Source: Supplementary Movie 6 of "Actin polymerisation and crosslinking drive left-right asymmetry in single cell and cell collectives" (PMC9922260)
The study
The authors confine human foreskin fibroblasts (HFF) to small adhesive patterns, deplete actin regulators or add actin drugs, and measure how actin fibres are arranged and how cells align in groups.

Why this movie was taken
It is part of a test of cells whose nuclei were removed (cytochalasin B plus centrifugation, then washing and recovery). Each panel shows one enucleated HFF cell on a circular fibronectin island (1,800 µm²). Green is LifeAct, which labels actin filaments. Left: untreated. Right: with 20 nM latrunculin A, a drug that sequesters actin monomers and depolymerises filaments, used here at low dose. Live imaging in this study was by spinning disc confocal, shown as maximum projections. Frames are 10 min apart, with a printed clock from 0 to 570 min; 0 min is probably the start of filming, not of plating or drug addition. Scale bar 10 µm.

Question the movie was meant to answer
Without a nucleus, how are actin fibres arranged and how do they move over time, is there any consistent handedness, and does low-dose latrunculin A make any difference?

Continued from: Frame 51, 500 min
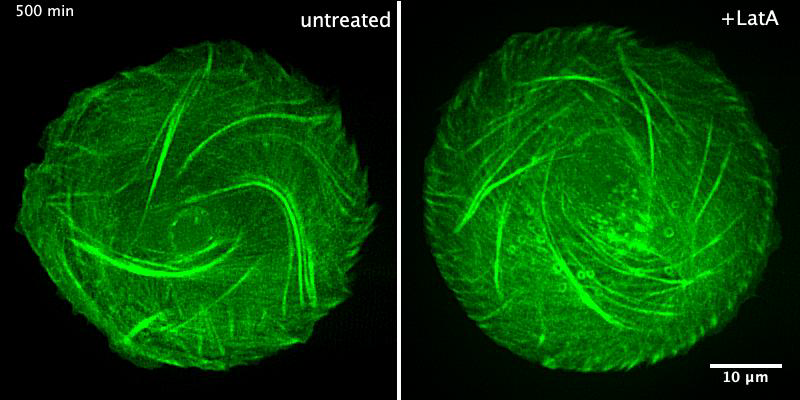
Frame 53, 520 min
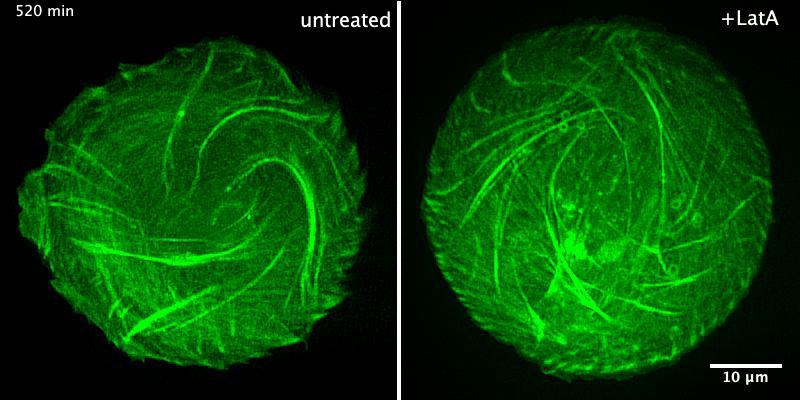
The latrunculin-treated cytoplast keeps swirling clockwise and again gathers actin into a contractile-looking knot. The bunched puncta pass under the core from lower right to lower left, roughly 7 µm in 20 min. By 510 min the fine curved fibres beneath the core are largely gone, and spiky, aster-like nodes stand in their place. They compact into a dense knot beside the lower cable by 520 min, supporting the idea that myosin draws failing fibres together. A strand meeting that cable's base in a sharp V at 510 min then sweeps clockwise until it crosses the cable, as if dragged by the network. Meanwhile an upper-margin bundle extends roughly 12 µm down the core's right flank, ending in a kink.

The untreated cytoplast keeps its anticlockwise pinwheel as its ring drifts about 5 µm rightward and fades. The right-hand arm's strands merge while its inner end recedes into a tighter hook. Left-hand and lower left bundles lengthen inward, probably from adhesions. Outer anchors stay largely fixed, and the meshwork drifts anticlockwise by only 0.1–0.2 µm per 10 min, so remodelling dominates here.

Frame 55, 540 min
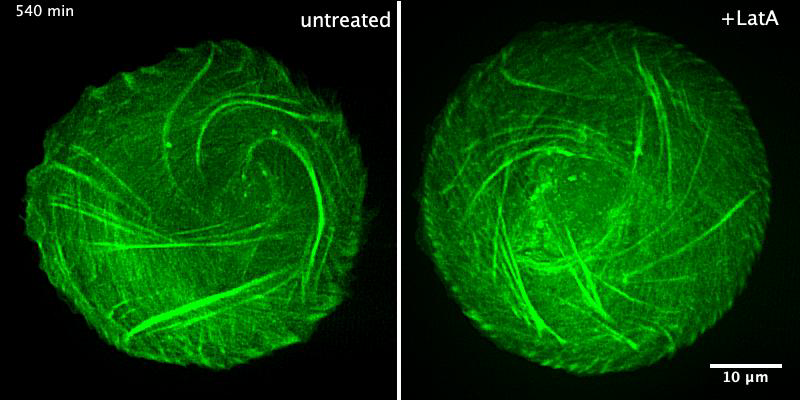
The latrunculin-treated cytoplast keeps swirling clockwise, dispersing its actin knot and wrapping its core in a more continuous ring of fibres. The knot breaks into clumps by 530 min, and by 540 min puncta trail up the core's left flank to its upper left. This again suggests that such knots are transient and travel with the rotating network. The lower cable loses its long inner part as they pass, then splits into short anchored strands. The upper-margin bundles curve under the core's right side at 530 min but are cut back by 540 min, leaving a node at one tip. Curved fibres gather beneath the core, perhaps partly from those lost ends. Lower left bundles meanwhile extend roughly 10 µm up the core's flank, and the upper left arch tightens over its top.

The untreated cytoplast keeps its anticlockwise pinwheel. Its lower left bundle merges with neighbouring strands into a long, thick cable, while the bowed bundle above it thins and straightens. The ring gives way to scattered puncta. Main anchors hold, and the peripheral meshwork drifts anticlockwise by about 0.5 µm per 10 min, although the core itself is too changed to measure.

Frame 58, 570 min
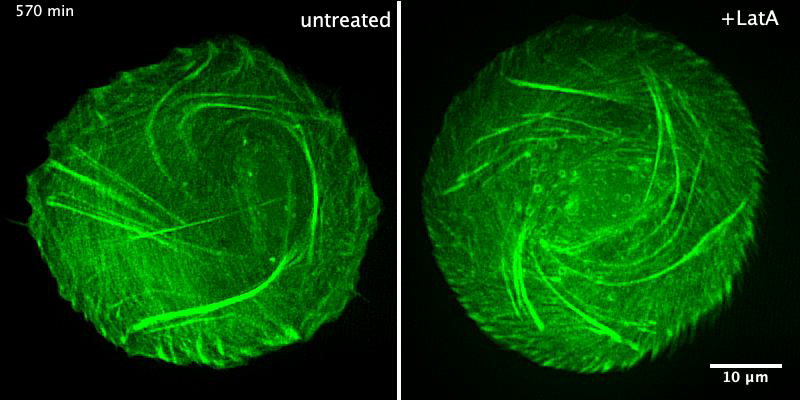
The latrunculin-treated cytoplast ends still in a clockwise pinwheel, replacing arms on one flank with long ones on the other. The upper left arch loses its inner half by 550 min, and lower left bundles lose their extension up the core by 560 min. Meanwhile, upper-margin bundles curve down the right flank, and right-hand fibres extend roughly 15 µm beneath the core, converging near the lower left bundles. Growth at adhesions plus sweep and merging probably builds these arms. Puncta disperse, so rotation cannot be measured here; more small actin rings gather beside the core, probably around vesicles.

The untreated cytoplast keeps its anticlockwise tilt and slow swirl. Its right-hand arm loses its inner hook, while the lower cable's inner part bends up to meet the arm's base, probably under tension. Main anchors hold as the peripheral meshwork still drifts anticlockwise by about 0.5 µm per 10 min.

Across the movie, neither cytoplast needs a nucleus for handed order or for handed motion: one swirls slowly anticlockwise, the other faster and clockwise. The contrast suggests that low-dose latrunculin reverses handedness, but one cell per condition cannot establish this.

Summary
In a fibroblast, bundles grow inward from adhesions while myosin II contracts the network linking them; if bundles tilt together, the network becomes a pinwheel and its flow becomes a swirl. Both cytoplasts keep this system working for 570 min without a nucleus.

The untreated one has sparse, partly tilted bundles at 0 min. It deepens them into an anticlockwise pinwheel by about 180 min and swirls slowly the same way. Meshwork 10–15 µm from the centre drifts anticlockwise in every interval, averaging about 0.25 µm per 10 min, and puncta beside the ring circle anticlockwise, about 100° between 160 and 220 min. Bundles held at their outer ends are swept along and sometimes spring back (180–240 min). Its centre drifts, markedly after about 250 min, and by 570 min the pinwheel is lopsided.

The latrunculin-treated one has clockwise-tilted bundles from the start. Its actin puncta show the core turning clockwise, typically around 40° per 10 min when it can be measured. Outer bundle ends mostly hold, so the core shears past anchored fibres. Arms break or shrink inside (260, 440, 500 min) and are replaced from the margin, probably by formin-driven growth plus sideways sweep. The pattern persists while its fibres turn over.

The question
Largely answered for these two cells. Without a nucleus, both arrange actin bundles as handed pinwheels and both swirl in the direction of their tilt. The untreated inner ends are offset anticlockwise (clear at 220, 360 and 460 min) and its network turns slowly anticlockwise. The latrunculin-treated inner ends are offset clockwise (0, 220, 360, 460 and 570 min) and its core turns clockwise, faster. Handedness is therefore consistent within each cytoplast and opposite between them, so neither handed order nor handed motion needs a nucleus. Latrunculin-induced reversal is the natural reading. In another of the study's movies an intact cell goes from anticlockwise to clockwise within about 80 min of the same dose, and low-dose latrunculin A makes keratinocytes swirl clockwise (PMC6432717) and reverses the chirality of myoblast alignment (PMC10942803). One cytoplast per condition, already tilted at 0 min, still cannot prove it here. Many cytoplasts, ideally filmed through drug addition, are needed.

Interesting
1. In the latrunculin-treated cytoplast, actin gathers into dense knots where cables fail (440, 520 min), then disperses within about 20 min. Myosin may be collapsing severed filaments into asters. I am moderately sure of the sequence and less sure of the cause. Image myosin II with LifeAct, cut cables by laser, and inhibit myosin.

2. The same cytoplast's core moves several micrometres away from flanks that lose bundles (about 180, 390, 420 min), and returned by 220 min as bundles regrew. Anchored bundles may centre the core by balanced tension. Confidence is moderate, because growing fibres could also push. Cutting one bundle should shift the core away from the cut if tension holds it.

3. Small actin rings are more evident in the latrunculin-treated cytoplast, with a few already present at 0 min and more beside the core by 570 min. They may be actin-coated vesicles, perhaps from altered membrane traffic. Confidence is low. Count them across many cytoplasts with and without drug, using endosome and membrane markers.

